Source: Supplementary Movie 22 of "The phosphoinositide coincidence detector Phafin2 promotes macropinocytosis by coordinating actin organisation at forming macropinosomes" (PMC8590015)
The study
The authors use live imaging of cultured human cells, mainly hTERT-RPE1 retinal pigment epithelial cells, to ask what Phafin2, a protein with PH and FYVE domains, does during macropinocytosis (actin-dependent uptake of extracellular fluid into large vesicles) and whether it influences the actin cytoskeleton.

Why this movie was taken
It tests the effect of placing wild-type Phafin2 at the plasma membrane at a chosen moment. Cells carry Phafin2-mCherry-SspB and a membrane anchor, Venus-iLID-CAAX; blue-range light (FITC channel) makes the two bind, which is meant to bring Phafin2 to the plasma membrane. The label DARK marks frames before this light and LIGHT marks frames with it. There is one greyscale panel; the channel is not stated, but it is probably Phafin2-mCherry (the related figure also shows the actin marker Lifeact). The cell line is not stated for this movie, but is probably RPE1. Frames are 5 s apart, 68 frames (about 5.5 min). No clock or scale bar is visible.

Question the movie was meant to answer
Does switching on the light change where the fluorescent signal is, or the shape and edge of the cell, and if so how soon and where?

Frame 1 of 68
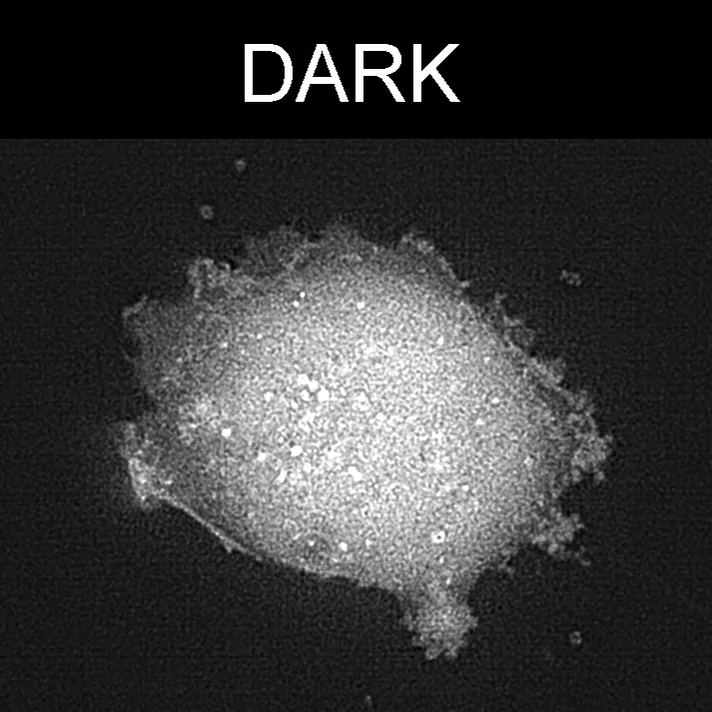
This cell, probably an RPE1 epithelial cell, carries a two-part light switch: Venus-iLID-CAAX sits in the plasma membrane, while Phafin2-mCherry-SspB should stay unbound until blue light opens iLID to SspB. In other work, Phafin2 binds phosphoinositides through its PH and FYVE domains, the FYVE domain favouring PI3P on endosomes and macropinosomes. Macropinocytosis begins when actin pushes the membrane into ruffles that fold over and seal around fluid; the new vesicle must then pass through cortical actin to move inward. The experiment asks whether forcing Phafin2 onto the membrane changes this actin-rich edge.

In the dark, most of the protein, if this is the Phafin2 channel, is in the cytosol: a diffuse signal is strongest over the thick cell centre and fades toward the thin margin. A smaller pool marks scattered puncta, clustered near the centre, and at least one small ring near the lower protrusion, probably PI3P-positive endosomes or macropinosomes. The cell already has ragged, ruffle-like folds around much of its margin, and one smooth, inward-curving side that is probably under tension. Faint edge signal there and in the folds could be folded membrane or some dark-state binding, so later recruitment must be judged against this baseline.

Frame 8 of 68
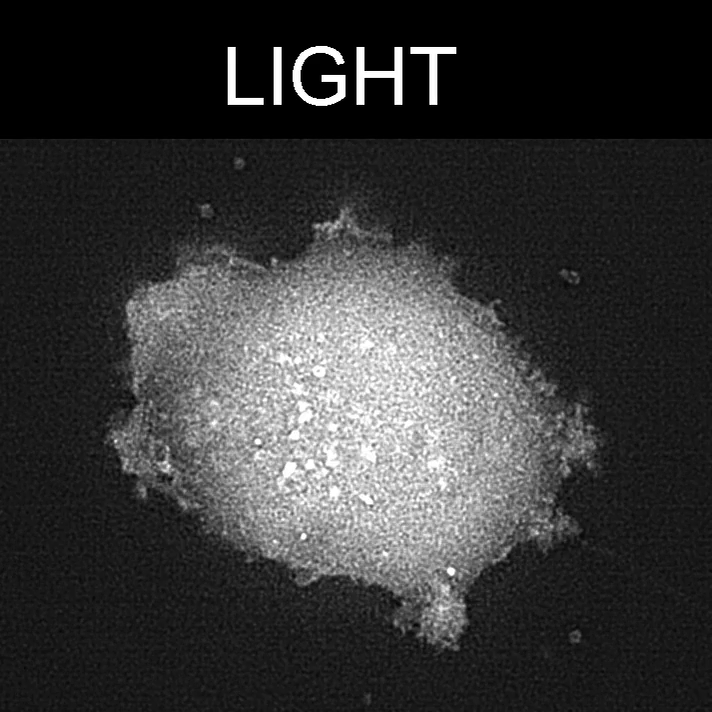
The cell was already ruffling vigorously before the light, so active edge remodelling is part of the dark baseline. Over about 30 s in the dark, the upper-left margin built a curled fold that lengthened down the left side and then moved inward as a bright rim, as expected when actin lifts a lamella and folds it back. The smooth lower-left side also began to lose its taut line. On the right, the thin corner started to draw in during the last 10 to 15 s of darkness, and the tip of the lower protrusion crept inward, so some edge withdrawal is baseline too.

In the first light frame the bright rim has gone. The upper-left lobe is broader and more evenly filled, and the lower-left edge is ragged with small bumps. In HeLa cells an iLID-CAAX pair recruits SspB with a half-time of about 5 s [PMC10393062], so some of the lobe's signal could be newly recruited Phafin2, but the cytosolic signal has not fallen and no continuous membrane outline appears. This step is larger than those before it, and several puncta near the left margin fade at the same time, so a focus shift or recording gap could contribute. A light response is not yet established.

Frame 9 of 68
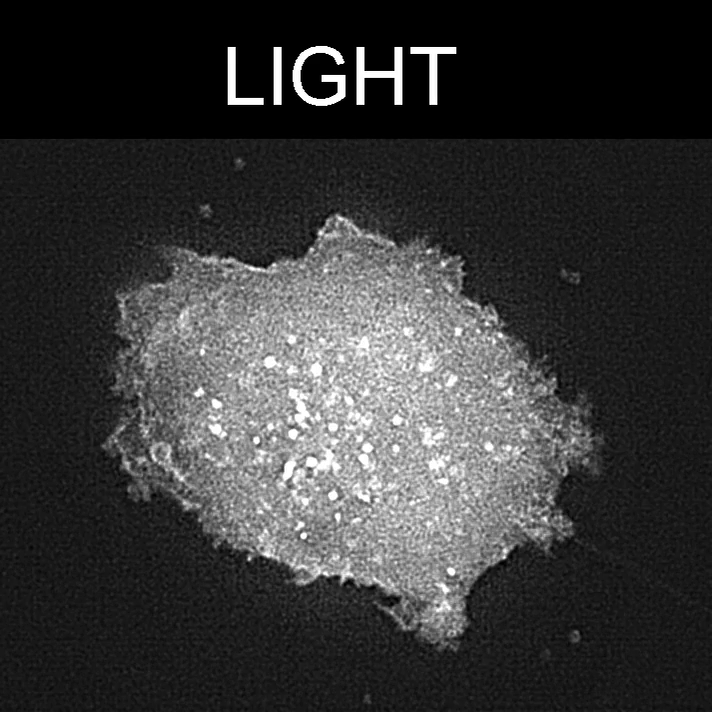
Phafin2 now appears to be moving from the cytosol to the plasma membrane, as expected if iLID has opened and captured SspB. Within one 5 s step, the margin gains a thin bright outline, clearest along the upper-left notch, the top protrusion and the lower-left folds, while the diffuse signal over the cell body dims and flattens. That fits the chemistry: cytosolic protein is brightest where the cell is thick, whereas membrane-bound protein follows the surface. The outline missing in the previous frame is therefore emerging now, though it remains patchy.

The puncta stand out more sharply and in greater number, including several near the left side, so the endosomal pool has not been visibly stripped. Less cytosolic haze could unmask them, but a focus shift could bring them into view and sharpen the edge too. A small ring at the lower-left margin may be a folded ruffle or a forming macropinosome. The cell's overall footprint has barely changed, so recruitment, if real, precedes any large shape response.

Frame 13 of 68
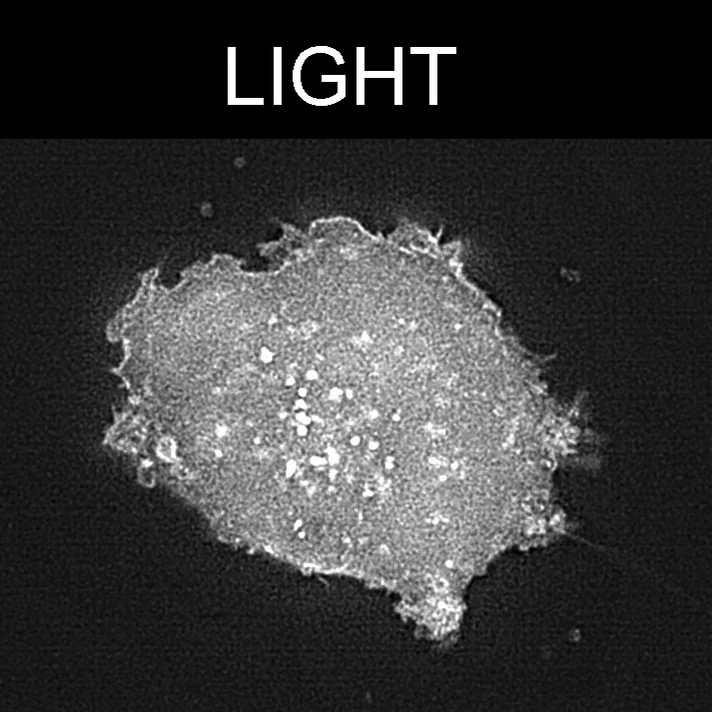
The recruitment suggested earlier now looks firmer: if this is the Phafin2 channel, the plasma membrane is holding the protein, because the bright outline persists for 20 s and becomes more continuous along the top and upper-right margins. The signal over the cell centre falls to about four fifths of its dark level and levels off by about 15 s after the first light frame, so most of the shift is quick. Bright puncta remain in the interior, so the endosomal pool, probably PI3P-bound, is not visibly emptied.

The edge keeps remodelling. The pointed top protrusion broadens into a rounded lamella with ruffles either side, while the upper-left margin goes from a smooth line to scalloped folds. On the right, the corner draws steadily inward and leaves faint strands at its old outline from about 10 s of light, probably retraction fibres still held by adhesions. That withdrawal began in the last dark frames and does not clearly speed up with light, and the cell ruffled in the dark too, so neither change can yet be credited to Phafin2.

The small ring at the lower-left margin persists, brightens, elongates, then becomes more compact, as a nascent macropinosome might. A folded ruffle carrying the membrane anchor could look similar; inward movement away from the margin would favour a sealed vesicle, and is not clear yet.

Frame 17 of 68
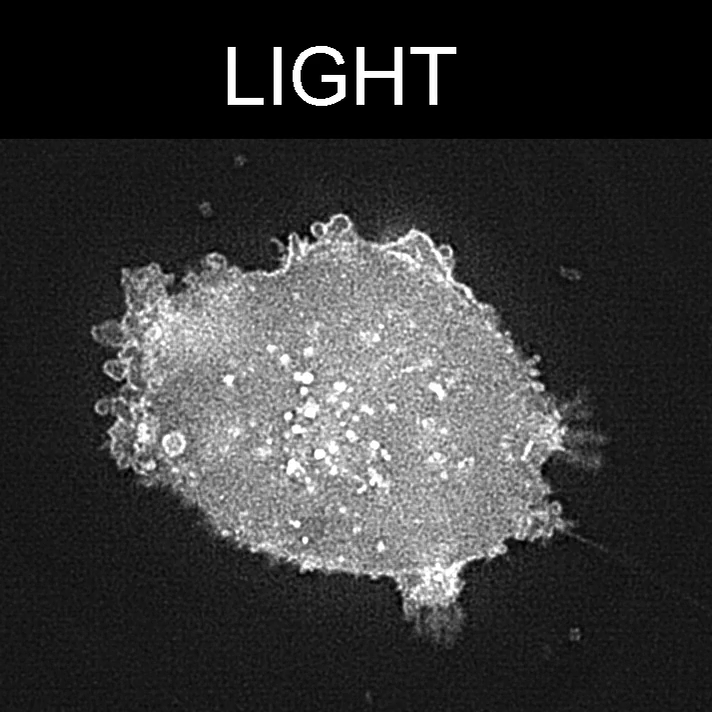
The cell edge is changing character: the thin lamellae and folds of the left and top margins are giving way to clusters of rounded, thin-rimmed lobes that look like blebs. They become obvious about 35 s after the first light frame and multiply over the next 10 s. Ruffles are pushed out by actin polymerisation, whereas blebs swell under cytoplasmic pressure where membrane loses its hold on a contractile cortex. Phafin2 at the membrane may be weakening that cortex or its attachment, but curled ruffles in cross-section could look similar, and an effect of light itself is not excluded.

Withdrawal, so far clearest at the right corner, now reaches the lower protrusion, which pulls in over the last 10 s and leaves faint strands that are probably retraction fibres still attached to the substrate. The right-hand strands lengthen as that corner goes on retreating. Together these suggest contraction or lost adhesion, and the earlier retreat on the right means it does not simply follow blebbing.

The ring near the lower-left margin becomes round and clear-centred and shifts slightly inward, strengthening the case for a sealed macropinosome. Its coat could be Phafin2 bound to phosphoinositide or retained with the membrane anchor. Interior puncta persist.

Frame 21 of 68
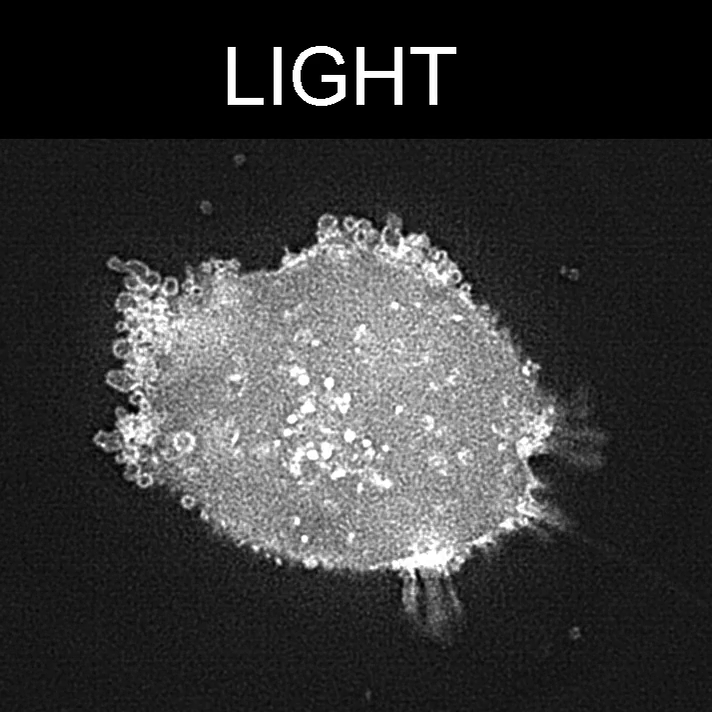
The contraction spreads while blebs take over the margin. The last lamella on the top margin gives way to a row of round lobes within about 10 s, and by 65 s after the first light frame the left side carries mostly small, closed ones. Those repeated closed outlines favour blebs over ruffles seen in cross-section. Their bright rims and dim interiors fit membrane-held rather than cytosolic Phafin2, if this is its channel.

The lower protrusion finishes collapsing into the body within about 10 s, and the right-hand corners keep drawing in. Their retraction fibres lengthen from the base while the far ends stay put, so some adhesions hold as the body pulls away, probably through actomyosin tension exceeding the support of the actin-rich edge. The intense patch at the base of the lower fibres is probably gathered membrane, not necessarily extra recruitment.

The ring on the left moves slightly farther inward without shrinking much, consistent with a sealed macropinosome. Interior puncta shift and cluster but keep their signal.

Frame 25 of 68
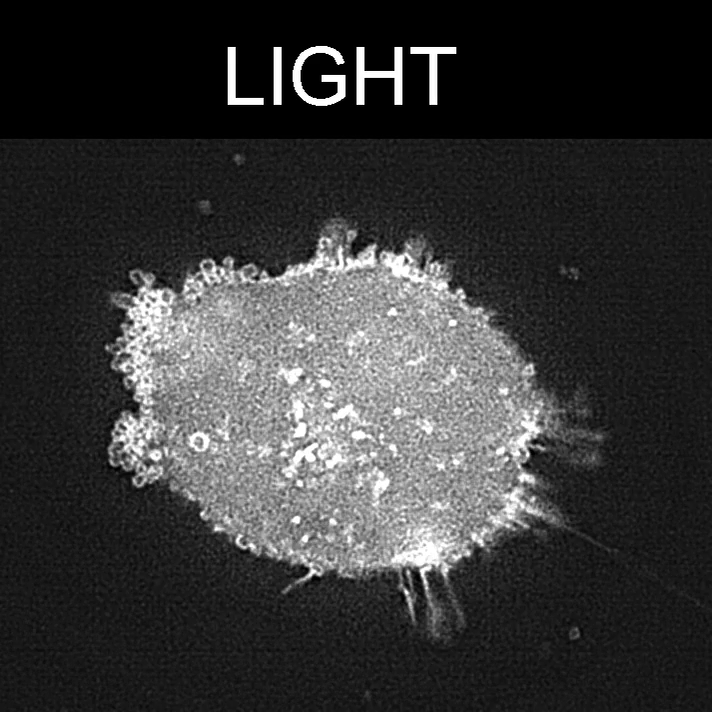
The contraction now reaches the top of the cell: within about 10 s the body edge there draws inward and flattens, while hazy lobes and short strands stay out near the old margin. Probably cortical actomyosin is pulling the body back faster than some membrane can let go of the substrate. The left-hand blebs draw in and pack into tight clusters of smaller closed outlines, as if they are retracting or being gathered as the edge shortens; no lamella replaces them.

The lower-left margin gains a thin process that lengthens over about 10 s. The edge behind it barely retreats, so it could be a filopodium or a retraction fibre coming into focus.

The ring on the left moves farther inward, becoming slightly smaller with a sharper, brighter rim. This strengthens the macropinosome reading: it has probably passed the cortex and may be gaining Phafin2 or concentrating its coat. Central puncta regroup into clumped and elongated shapes, perhaps endosomes crowding or tubulating, still without obvious loss of signal.

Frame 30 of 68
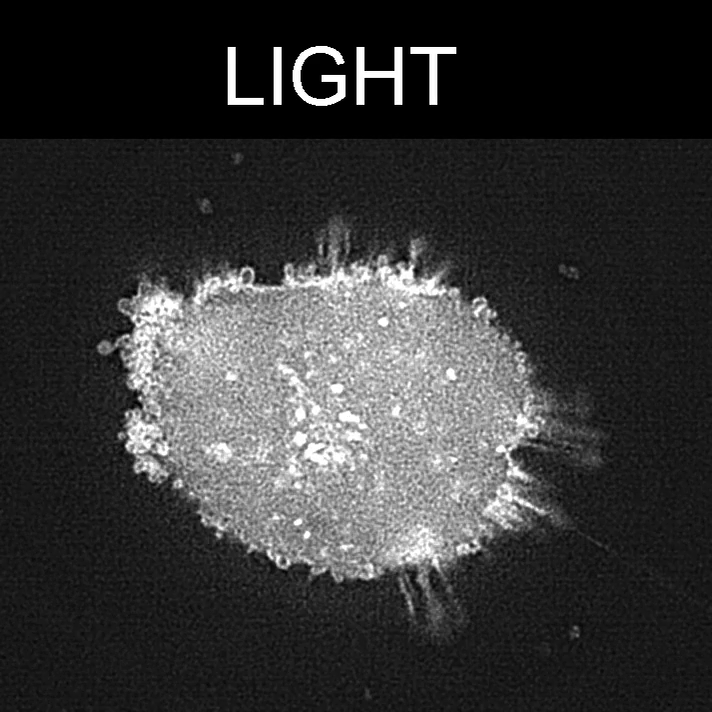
Contraction continues more slowly, and blebbing now extends around most of the cell. The left and top margins creep inward, while by 110 s after the first light frame small closed lobes also line the lower-left and previously smoother upper-right edges. The weakened or contractile cortex suggested earlier therefore probably affects the whole cell, as expected if recruitment is global. Individual blebs change between frames while their clusters persist, which suggests repeated swelling and retraction. The retraction fibres still hold their outer ends. The thin lower-left process fades over about 20 s; its tip stays put for the first 10 s while it dims, so it may be a retraction fibre thinning or leaving focus rather than a filopodium pulling back.

The probable macropinosome drifts inward as a clear ring for 20 s, then becomes a blurred patch without a visible lumen in the last 5 s. It may have collapsed, deformed or left the focal plane; nearby puncta stay sharp, so general defocus is unlikely. The central endosomes gather more tightly and remain bright, possibly through inward transport or crowding as the cell contracts.

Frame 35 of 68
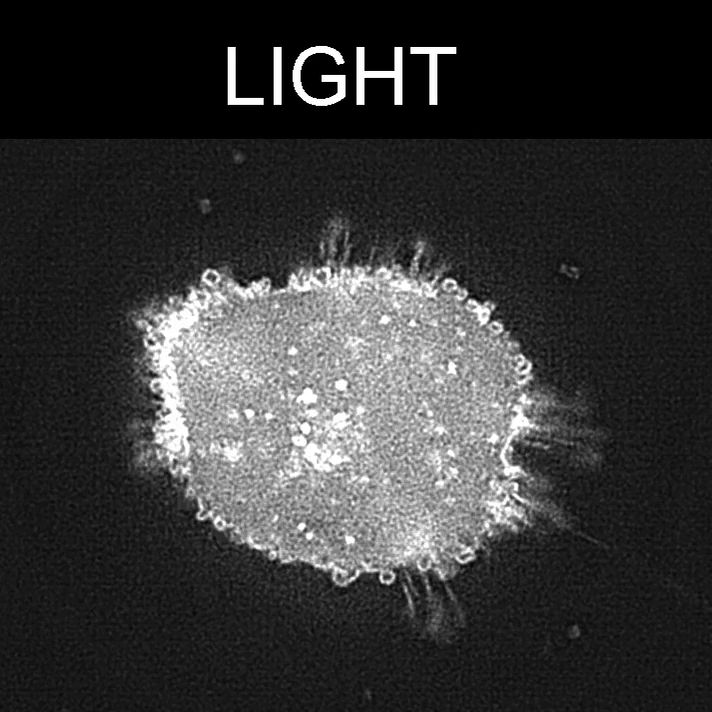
The cell's left side now contracts faster: its bleb-covered margin creeps inward for about 15 s, then moves two to three times faster over the last 10 s and compacts into a dense band, leaving haze near the old edge. Such acceleration would be expected if the remaining adhesions there are giving way and each loss loads the rest. The right-hand retraction fibres barely move, so shortening is probably greatest where adhesion has failed. The band's greater brightness could be folded membrane packed together rather than more Phafin2 recruited. Along the upper-right and lower margins, round lobes become larger and clearer while their neighbours change between frames, fitting continued bleb turnover; no lamella re-forms by 135 s after the first light frame.

The probable macropinosome had not collapsed, as I allowed earlier: a small, bright-rimmed ring returns at nearly the same place for two frames, then blurs again. It is probably the same vesicle moving through the focal plane or briefly changing shape. Central endosomes shuffle but stay bright and clustered, so their Phafin2, if this is its channel, still shows no clear loss to the plasma membrane.

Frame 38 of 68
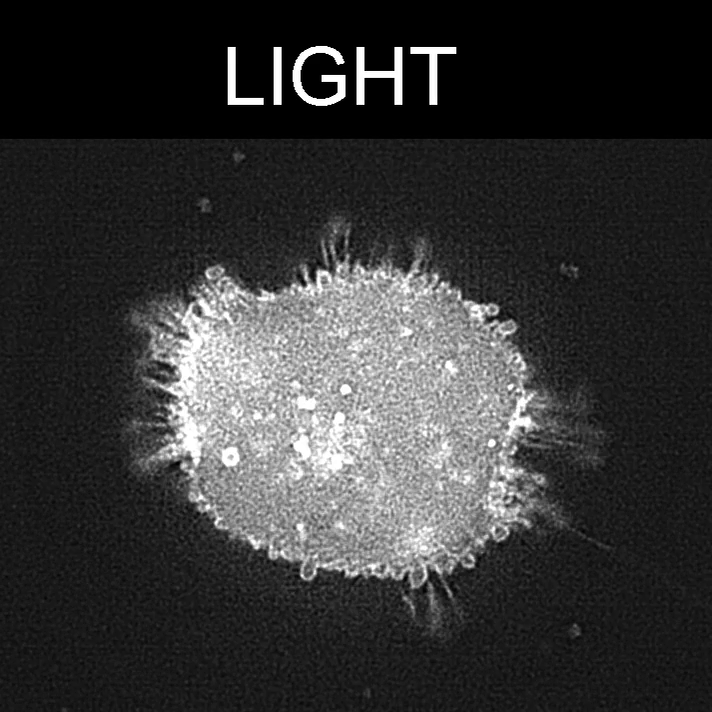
The cell's left side keeps contracting, pulling the body away from membrane still held at the old margin. Over 15 s the bleb-packed edge moves steadily inward, and dark gaps open outside it between thin strands whose outer ends barely move. The haze noted earlier therefore looks like out-of-focus retraction fibres, so adhesion there has failed only partly. The dense band narrows as the fibres emerge, which fits stored folded membrane being drawn out better than growing Phafin2 recruitment. Elsewhere blebs still turn over: a lobe on the lower margin swells over the last 10 s, and no lamella returns.

The probable macropinosome regains a thick, bright rim and clear lumen within 5 s and keeps them, supporting a vesicle that had left focus. It hardly moves while the edge approaches, so contraction is not simply sweeping it inward. The rim may hold more Phafin2, but better focus would also brighten it. Central endosomes remain bright; a few peripheral puncta fade, possibly leaving focus.

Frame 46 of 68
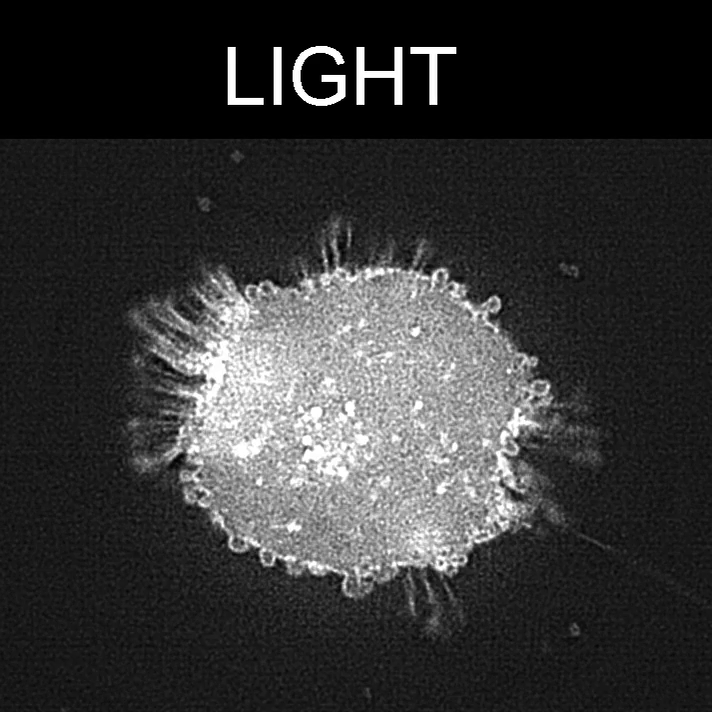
The cell's contraction now concentrates at its upper-left corner, where the last broad lobe collapses into the body within about 20 s. The edge keeps moving inward to 190 s after the first light frame, drawing out long retraction fibres whose outer ends stay put, while the lower-left margin hardly retreats. Local adhesion therefore probably decides where the body can shorten. The band behind the fibres brightens again and spreads inward, fitting membrane gathered on a thickening cell, though added Phafin2 cannot be excluded.

Along the lower and right margins, blebs become larger and more widely spaced over the last 10 to 15 s, suggesting that pressure still finds weak cortical sites.

The probable macropinosome loses its lumen within 5 to 15 s and becomes a compact, then elongated bright clump at the same place. It may be shrinking, leaving focus, or docking or fusing with endosomes; no merger is resolved. Other puncta remain bright, and more appear outside the central cluster, so endosomal Phafin2 still shows no clear loss.

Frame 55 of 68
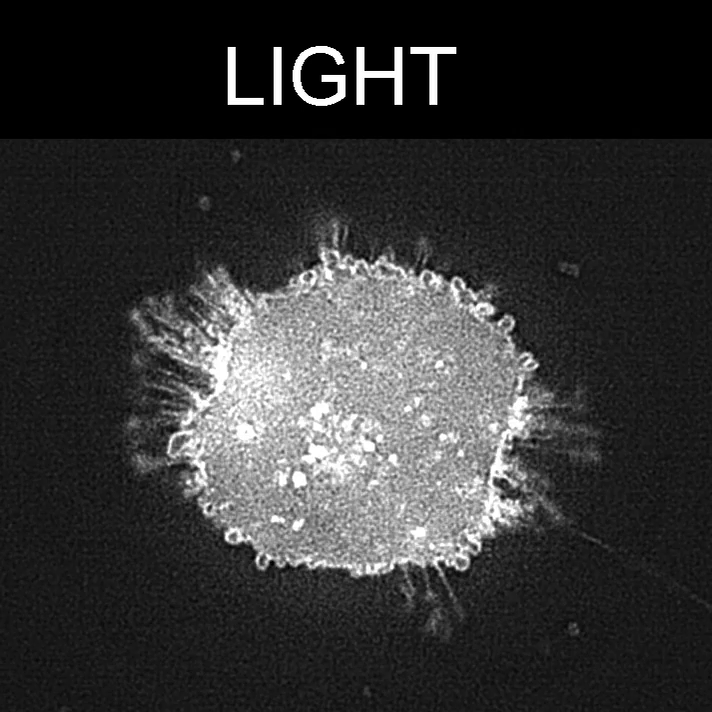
The cell has nearly stopped contracting but keeps blebbing. By 235 s after the first light frame, its body creeps in only slightly beside the left and right fibres, and the top margin bulges outward a little. Cortical tension is probably now nearly balanced by the anchored fibres and internal pressure. Blebs still turn over: the large lower-margin lobe disappears within about 25 s, a narrow lobe briefly extends along the top fibres before shortening, and a larger one swells on the left in the last 10 s. No lamella returns, so the switch away from ruffling lasts while light continues. The upper-left fibres look more beaded, perhaps from slack membrane or small blebs between them.

The probable macropinosome was not lost by fusion, as I had allowed: within 10 to 15 s it is a round, bright body again, with a pinprick lumen visible at times. Its outer width matches that of the clear ring seen before the clump, so it has probably not shrunk further. The thicker, saturated rim that fills its centre may mean that its coat has gained Phafin2, though a focus shift could also hide the lumen. Central endosomes keep their signal.

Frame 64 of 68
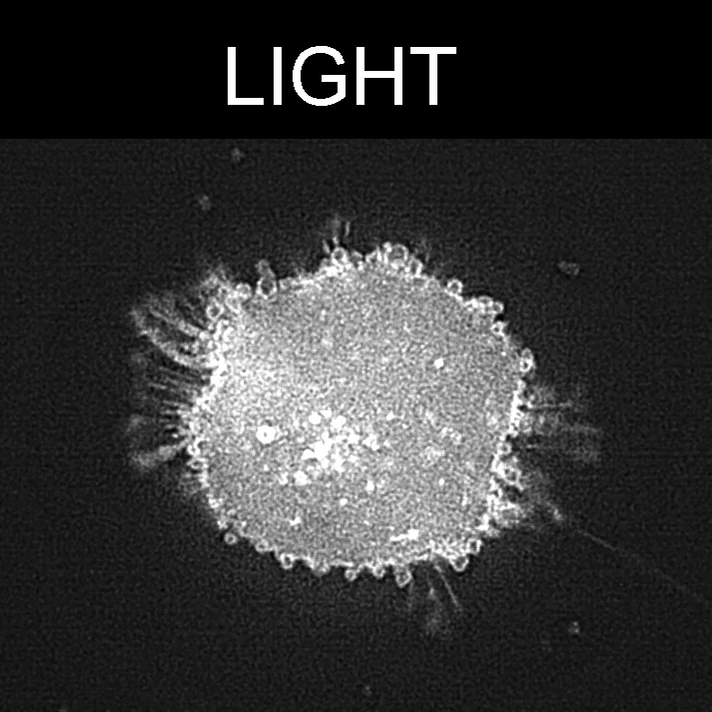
The cell has settled into a nearly stationary blebbing state: cortical tension still holds the body in, while pressure keeps finding weak cortical sites. Up to 280 s after the first light frame, the retraction fibres keep their outer ends and the body draws in only slightly on the left, where the large bleb retracts within about 15 s. Others swell along the top and upper-left margins, and small, fairly evenly spaced lobes line the lower margin in the last 10 to 15 s. Such retraction probably means actomyosin can still rebuild beneath individual blebs, so the cortex is locally failing rather than lost. No lamella returns.

The probable macropinosome reopens a clear lumen within 10 s, becomes a clump, then shows a small lumen again, all at much the same outer width, which fits changing focus or shape around a densely coated vesicle of steady size. It moves toward the central endosomes over the last 15 s without visibly fusing. They pack more tightly and stay bright, while some outlying puncta fade.

